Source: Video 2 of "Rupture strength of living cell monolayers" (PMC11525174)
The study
The authors grow single-layered sheets of MDCK (dog kidney epithelial) cells between two rods, digest away the collagen support so that the sheet hangs free in medium, and test how it responds to mechanical load. With no substrate, all the force is carried by the cells and the contacts between them.

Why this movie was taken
It is a close-up, cell-scale view to go with low-magnification mechanical tests of whole sheets. The cells stably express E-cadherin-GFP, an intercellular adhesion protein fused to GFP, and are otherwise untreated. The caption says the sheet is under constant stretch; it does not give the amount or say whether stretch is held or still increasing. Single greyscale panel. The caption says phase contrast at x40, but the frames look like fluorescence, with the E-cadherin-GFP signal in white; this mismatch is unresolved. The clock runs from 00:00 to 01:21 over 82 frames, read here as min:s (about 1 s per frame) because the caption gives time in seconds. Scale bar 10 µm.

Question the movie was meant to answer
How do the cells, their contacts and the E-cadherin signal behave while the sheet is under stretch?

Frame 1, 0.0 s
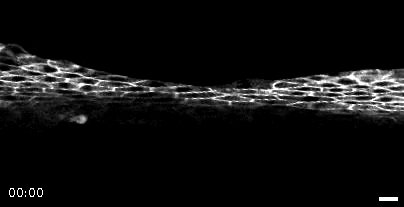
A freely hanging MDCK sheet is holding itself together under stretch, with no substrate to share the load. Each cell passes force to the next through E-cadherin, whose outer domains bind between neighbours and whose tails link through catenins to cortical actomyosin. Other work shows that keratin filaments anchored at desmosomes form a second load path that stiffens at large strain; neither keratin nor actin is labelled here. E-cadherin-GFP reports where adhesion protein sits, not how much tension it bears.

The sheet is already strongly deformed. Its cells are drawn out along its length, many roughly 10–15 µm long and only a few micrometres wide, yet E-cadherin still outlines them in a largely continuous network, with bright patches at some vertices and short end-to-end contacts. The tissue tapers to a bridge only a few cells across, where stress is probably highest because few contacts share the force. Whether this neck reflects stretch alone or an earlier tear cannot be told from one frame. The lower margin fades, probably because the sheet curls out of focus, so its true width is uncertain. A rounded body below may be a shed cell.

The test is whether these contacts hold, rearrange or separate.

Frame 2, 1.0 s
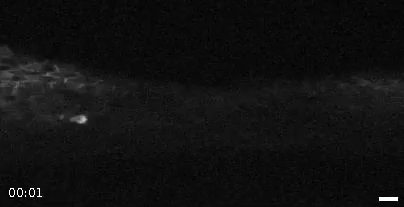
The junctions have probably not come apart. The E-cadherin network has almost certainly left the focal plane, because the sheet shifted in depth or the focus moved. Across the neck and the wider region beyond it, the sharp cell outlines give way to a faint haze within one second. Endocytosis normally takes minutes to clear junctional cadherin, and a rupture would be expected to leave recoiling edges or a gap, neither of which is visible. The rounded body keeps its place and stays bright, which argues against bleaching or loss of illumination, although the grainier background suggests that exposure or display scaling also differs.

At the wider end nearest that body, elongated cells still show blurred E-cadherin borders, and the upper margin keeps its slope, so the tissue there remains joined. Dim haze also extends below the former lower margin, weakly supporting a sheet that curves in depth and a neck that may be wider than it looked. Whether contacts in the neck are intact cannot be judged here.

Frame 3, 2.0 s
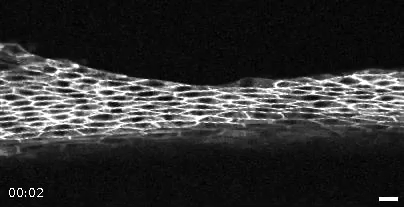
The sheet is intact: E-cadherin again outlines closely packed cells from the wide end through the neck, with no evident gap. Cells could not rebuild such a network in one second, so this return to focus confirms that the contacts survived. The stronger signal therefore doesn't show new cadherin recruitment.

Cells throughout are lens-shaped and aligned with the sheet's long axis, their tapered ends wedged between neighbours. This staggered packing probably passes load through long lateral contacts as shear, as well as through the short end contacts as tension. The dark centres are cell interiors enclosed by cadherin, not holes.

The neck now shows roughly six or seven rows, correcting my earlier "only a few cells across", and dim, stretched outlines beyond the lower margin support tissue curling out of plane. The rounded body is no longer visible, and its former position overlaps in-focus cells, so it probably lay at another depth rather than beside the sheet.

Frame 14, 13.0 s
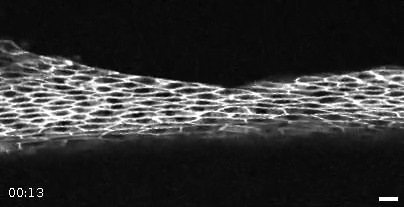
The sheet is still being deformed, and unevenly. Along the upper free margin, cells on either side of the neck move apart steadily: those beyond the neck travel about 10 µm and those at the wide end 2–3 µm the opposite way, which rules out simple drift. That span lengthens by roughly 14%, while cell corners near the lower margin hardly separate, and mid-width cells move by an intermediate amount.

The neck's upper edge is probably already losing its outermost contacts. The tissue between the free edge and one trackable interior vertex there thins from about 9 to 4 µm by 12 s, mostly over 10 s, while the same depth changes by a fifth or less along either flank. The edge rows end as facing tips on the two sides, a formerly interior cell becomes the border of a shallow V, and a dim, domed edge cell flattens and fades. Separation of one or two edge rows would do this; rolling out of focus could contribute.

Cells below the notch remain outlined by E-cadherin without a gap, and most keep their neighbours, so the load has probably shifted onto the next rows, which yield through cell stretching and shear.

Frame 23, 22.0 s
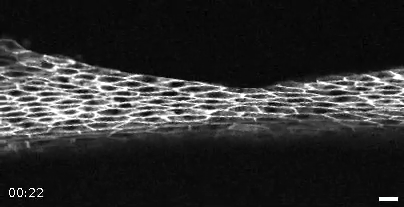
The sheet is still lengthening along its upper margin, and nearly all of the new length appears in the neck. Edge cells beyond the neck travel another 10 µm or so outward at about 1.1 µm/s without slowing. Cells at the wide end now follow them by only 1–2 µm, so part of this motion is the whole sheet sliding. Subtracting that slide leaves the upper edge roughly 9% longer, with the neck's own edge gaining about 16% and the wide end's edge none. Lower-margin corners shift together by 3–6 µm and separate by only 1–2%. This gradient suggests combined stretching and bending, as if the neck's upper side is being opened. The steady rate fits continued loading better than decelerating creep, although sustained creep remains possible.

The neck's V has broadened into a shallow arc. Its border is the thin E-cadherin outline of the cell exposed by 13 s, and it barely recedes further, so any early edge separation has paused while this new edge cell is drawn out. Nearby edge cells flatten and dim, probably by thinning or rolling out of focus. Below them, trackable cells keep their neighbours, so strain is accommodated mainly by changes in cell shape.

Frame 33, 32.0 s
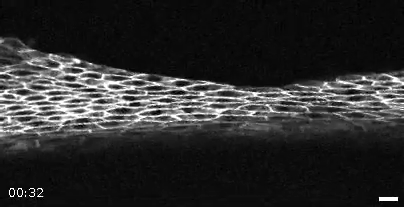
The sheet is still elongating as one connected tissue, and the bending component is now clearer. Its lower margin slides about 4–6 µm along its length with almost no separation between cell corners. Along the upper margin, cells at the wide end move only about 2–3 µm, while those beyond the neck move about 10 µm. The two sides of the neck are thus turning in opposite senses, and the upper margin beyond it tilts less steeply. After the common slide is removed, the upper edge gains another 6% or so, nearly all of it across the neck, which gains about 11%; simple drift can't produce that. The steady pace still favours imposed loading over slowing creep.

E-cadherin remains continuous along the neck's broadening arc, and trackable neighbours stay together, so existing contacts still transmit the load while cells deform. Just beyond the neck, lower rows blur into haze, probably by curling out of focus; the narrower sharp band doesn't show cadherin loss.

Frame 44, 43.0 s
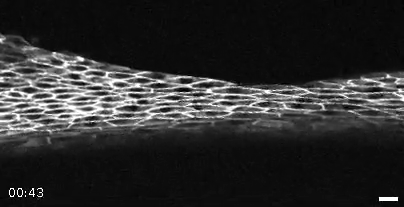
The sheet keeps elongating without visible tearing, and the neck's upper side opens faster than before. Along the upper margin, cells beyond the neck advance about 12–14 µm in 11 s, or roughly 1.2 µm/s, while those at the wide end follow by about 2 µm. This edge therefore lengthens by about 10%, and the neck alone by about 15%. The lower rows slide 4–6 µm at the wide end and 7–10 µm beyond the neck, so the lower side now lengthens too, by a few per cent. Bending continues but overall stretching has grown. A pace that holds or rises fits imposed loading, or progressive yielding at the neck, better than slowing creep.

At the wide end, lower rows slide 2–3 µm farther than upper rows while the cells keep their neighbours. Long lateral contacts therefore accommodate shear, probably because cell shapes and cortices deform while cadherin-catenin links stay engaged. E-cadherin also remains continuous beneath the neck's lengthened arc, where the edge cell is thin and drawn out, only about 3 µm deep, so this likely stress concentrator has not begun to split further.

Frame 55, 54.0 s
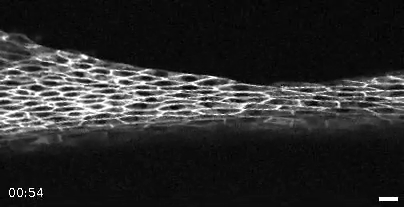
The sheet keeps extending as one connected tissue, and the upper side of the neck is still being opened. Along the upper margin, cells beyond the neck travel about 12–13 µm while those at the wide end move about 2 µm, lengthening that edge by roughly 9% and the neck's own edge by about 16%. Lower rows move 4–6 µm at the wide end and 7–8 µm beyond the neck, separating by only 2–3%. The undiminished pace, about 1.2 µm/s, again fits continued loading or progressive yielding rather than slowing creep.

The wide end's upper cells near the neck do not share this stretch. Their spacing shrinks by about 4% here and 9% since 2 s, so they are slowly unloading while the neck gives way. That is how the flank of a growing notch would behave.

At the wide end, lower rows also slide roughly 2–3.5 µm farther than the upper edge. Spread over ten or so rows, that is only a few tenths of a micrometre per row, so slight cell tilting and cortical deformation can probably absorb it without junctions letting go. Trackable cells do keep their neighbours, and E-cadherin still borders the thin edge cells at the neck, with no gap opening.

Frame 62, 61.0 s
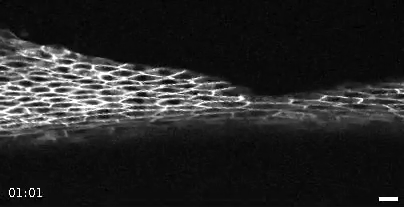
The sheet is now rupturing, starting at the neck's upper free edge. The drawn-out cells beside the blunt ends of two wide-end rows dim gradually from about 55 s and steeply at 58 s. Their E-cadherin outlines are then interrupted, and by 60 s a notch has opened. By 61 s it is deeper, several upper rows no longer cross the neck, and only a few rows plus the blurred lower tissue bridge it.

Stored tension drives the recoil. Upper cells at the wide end reverse their slow slide between 57 and 58 s and retreat about 9–10 µm by 61 s, speeding up from 1 to nearly 4 µm/s as the notch deepens. Beyond the neck, upper cells move about 20 µm the other way over the interval and lower rows about 11 µm. Lower-margin cells at the wide end stay joined and nearly still. Each lost contact probably shifts load to the next row, so the tear advances inward.

Bright cadherin still borders the retracted ends, favouring separation along cell-cell contacts over cells bursting, though membrane or cortical failure cannot be excluded. Failure thus begins at the arc whose outermost rows had already thinned away by 13 s.

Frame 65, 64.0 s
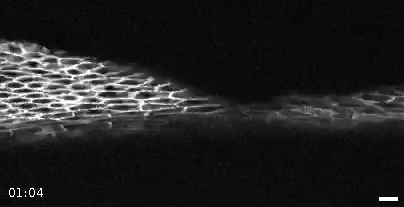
The tear has cut through the last sharply visible rows of the neck, and the two sides are recoiling apart. The retreat never stops but is strongly uneven. Cells at the wide end retreat about 3 µm by 62 s, when the few rows still crossing the neck are drawn out to roughly 25 µm between end contacts. They then snap back 8–9 µm in the next second and about 5 µm in the one after; those beyond the neck retreat roughly 16–18 µm in total, with the same burst. This burst fits a few remaining rows carrying the load until their contacts fail almost together.

Recoil shows that the tissue had stored elastic tension. Near the stump, spacing between trackable junctions shrinks by about a tenth, so cells shorten as they unload, probably through their cortex and keratin network.

E-cadherin still outlines these cells and ends in open forks along the torn slope, again favouring failure at or near cell-cell contacts. Dim tapered tips could be drawn-out or damaged cells. Only defocused haze now spans the neck, so complete severance can't be confirmed.

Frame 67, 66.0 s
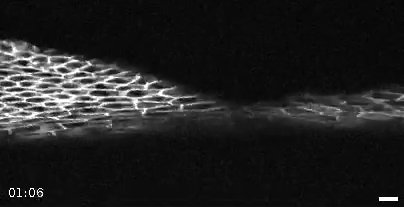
The torn sheet is still recoiling, but a remaining tether along its lower margin appears to hold it together. At the wide end, upper-edge cells retreat about 6 µm, slowing from just over 3 to about 2.5 µm/s. This follows the 8–9 and 5 µm/s of the two fastest seconds, a decay expected of tissue relaxing against internal friction. Mid-width cells retreat about 4 µm, lower-margin junctions only about 1–2 µm, and cells beyond the neck move a few micrometres the other way. Fully freed tissue should retract across its whole width, so this gradient favours a strained band of out-of-focus cells still bridging the neck, where faint drawn-out strands persist.

The wide end therefore shears as its cut upper side unloads against the held lower side. Trackable neighbours stay together, and one upper cell shortens by roughly 5%, consistent with elastic recovery of the cytoskeleton. Lower E-cadherin outlines sharpen, probably because curled tissue turns into focus rather than because cadherin is recruited. No further row visibly separates, so the tear has probably stalled for now.

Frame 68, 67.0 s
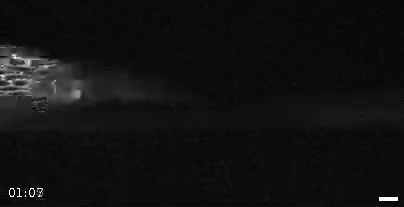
The tissue has probably left the focal plane again rather than come apart. Within one second nearly all E-cadherin outlines vanish from the stump, the lower margin and the tissue beyond the neck, leaving faint haze. Junctional cadherin can't be cleared that fast, and the loss is simultaneous on both sides of the neck, far from the tear as well as beside it. A tether letting go would swing or retract tissue, but would not by itself dim every contact together. The blackout at 1 s looked the same.

Only a patch of cells at the far wide end keeps its outlines, and it still lies close to where the stump was. One end-to-end contact there may sit several micrometres farther back from the neck. The frame is heavily degraded, its clock digits overlap and the cell pattern repeats, so a true recoil can't be separated from a mismatch.

A final release, with the stump swinging out of focus, remains possible. Whether the tether I inferred at 66 s still holds can't be judged from this frame.

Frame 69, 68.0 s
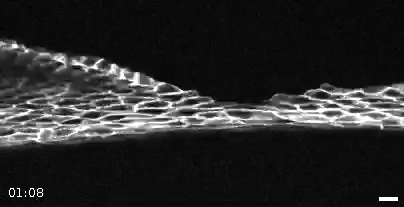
The sheet isn't severed: a bridge of roughly three to five cell rows, about 13 µm across, still joins the two sides. E-cadherin outlines its cells continuously along the lower margin, and this link couldn't have re-formed in one second, so the loss of signal at 67 s was defocus. The bridge is probably the lower tissue that was hazy at 64 s, now in focus.

Cell shape now suggests where the load runs. Rows leading into the bridge stay long and tightly aligned, as expected of cells under tension. Along the cut upper margin, cells are shorter, with contacts standing across the former stretch axis, and the far stump has a scalloped edge, consistent with elastic unloading. The dim zone beneath the upper margin is probably slack tissue buckling out of focus. Bright edge contacts probably reflect crowding or edge-on viewing, since recruitment is unlikely this fast. The few remaining rows now probably carry most of the force.

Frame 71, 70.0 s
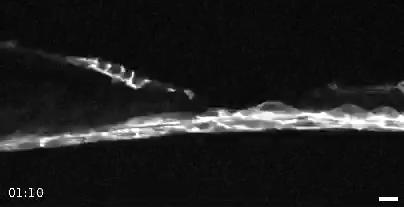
The torn sheet is still held by its bridge while its lips go on parting: the cut edge of the wide end retreats about 2–3 µm and the far stump about 4 µm the other way in 2 s. A squarish lower-margin cell shifts by only about 1 µm along the sheet, so the bridge acts as the hinge. One more row probably lets go. An upper outline that crossed the bridge continuously at 68 s ends in an open fork on the wide-end side by 69 s, and the notch floor lies a few micrometres deeper, though a depth shift could contribute.

The tissue is also bent in depth, and the focal plane now cuts it in two places. E-cadherin is sharp only along the upper margin and in a narrow lower band, while the outlines between them fade. This is probably a trough- or fold-shaped sheet crossing another plane, not a hole, because severed rows should snap apart.

The lower band runs unbroken through the former neck, so contacts there still carry load. Domed outlines along its inner side probably show cells in profile. Other work on suspended MDCK sheets finds that apical–basal differences in myosin drive curling, which tension opposes; unloading may have let it increase here, though a focus change alone could explain the view.

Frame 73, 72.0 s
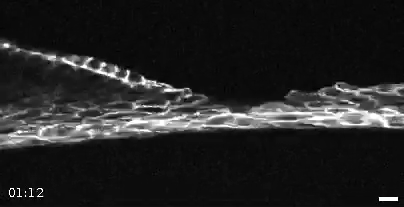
The bridge still holds, and the torn lips keep spreading around it like a hinge. Cells on the cut edge of the wide end retreat about 2–3 µm and those of the far stump about 4 µm the other way, while the recognisable lower-margin cell stays within about 1 µm. The notch floor barely changes, so no further row appears severed. The spreading probably combines residual recoil with continued loading.

E-cadherin outlines reappear between the two sharp bands, first beside the lower band and then further up. That confirms joined, out-of-plane tissue rather than a hole, though tissue flattening and a focus shift both fit. The bridge's narrowest part shows about three or four long, aligned rows across 8–10 µm, narrower than the 13 µm at 68 s, as expected if an upper row was lost in between.

Along the upper margin, E-cadherin forms a comb: strong inner and side contacts, but little on the outer face. Cadherin needs a partner cell, so this fits a free cell surface, whether edge cells or folded tissue seen in profile.

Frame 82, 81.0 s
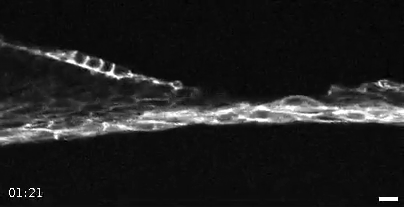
The bridge is still carrying load as the movie ends. Stretching has probably resumed, because cells along the lower margin, nearly still at 72 s, slide about 4–7 µm at the wide end and 14 µm beyond the neck, so this side elongates by roughly 7%. The lips spread faster: the near tip retreats about 5–6 µm, cells along the comb about 8 µm and those of the far stump about 22 µm the other way, widening the gap from roughly 50 to 80 µm.

The stump's pace doesn't decay but climbs from about 2 to 3.6 µm/s at 77–79 s before returning to 2. The bridge cells and the near lip surge in the same two seconds. I therefore favour continued loading over the residual recoil I included at 72 s, with a brief slip, perhaps one more inner contact yielding.

E-cadherin still outlines three or four long rows through the bridge, about 10 µm wide, and tracked cells stay joined. Rows above it blur, probably by curling, although slight further peeling could be hidden. One cell on the bridge's free side becomes more domed, consistent with local unloading or rolling. Contacts thus withstood large deformation, then failed progressively from the edge; complete severance is never shown.

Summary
A suspended MDCK sheet carries load only through its cells and their contacts. E-cadherin couples neighbours to cortical actomyosin, and other work shows keratin–desmosome networks share large strains; only E-cadherin is visible here. From 2 to 54 s the neck's upper free edge opened at an undiminished pace, about doubling in length, while trackable neighbours stayed joined and the lower side lengthened little. Its outermost one or two rows had probably already separated or rolled away by 13 s, and upper cells on the wide-end flank shortened slightly as the neck gave way. The new edge cells dimmed from about 55 s, recoil began at 57–58 s, and by 60–61 s a notch had opened. The tear ran fastest at 62–64 s, and recoil of both sides, peaking near 9 µm/s and then decaying, revealed stored elastic tension. Cells near the stump shortened by about a tenth as they unloaded. The vanished outlines at 1 and 67 s were focus loss, because an E-cadherin-lined network was back a second later. From 68 s a bridge of a few rows held both sides; it probably lost one more row by 70 s, and at 81 s it was still joined and had lengthened, probably under continued loading.

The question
The movie answers this partly. Before rupture, most contacts hold while cells deform, with few visible neighbour changes (13–54 s); the neck's outer edge is the exception (2–13 s). Contacts then fail progressively from that edge (58–64 s), while the lower rows remain connected (68–81 s). E-cadherin stays at surviving borders and on retracted ends, which favours separation at or near cell-cell contacts, but membrane or cortical failure can't be excluded. No clear recruitment precedes the tear, and the dimming of the drawn-out neck cells can't be told apart from thinning or defocus. The frames can't show which link broke, how much force it carried, or whether load was held or rising, although the steady opening favours rising load. This is one sheet, and complete severance is never seen.

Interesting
The failure site was marked early. Tissue above one neck vertex thinned from about 9 to 4 µm by 12 s, some 45 s before the tear ran, while the flanks hardly changed. The study's low-magnification movie of an untreated sheet under a steady ramp looks similar: a V forms at one free margin and sweeps across, leaving a strip along the opposite side. This view may therefore sit at the tip of an older tear. I'm confident of the location but not the cause; laser-notching other edge sites and tracking strain in z-stacks would test it.

Tearing advanced slowly, then in a burst, then spared a bridge. Remaining rows may share load until several contacts fail together, and unloading or bending may then slow the tear. The burst is clear, but the mechanism of arrest is a guess. Force recording with faster imaging, with and without keratin disruption, could separate these possibilities.

After tearing, the sheet bent in depth, and a comb of cells along its upper margin lacked E-cadherin on the outer face (72 and 81 s). Unloading may have released myosin-driven curling. I'm moderately sure of the bending and unsure of its cause; volumetric imaging with myosin inhibition would test it.

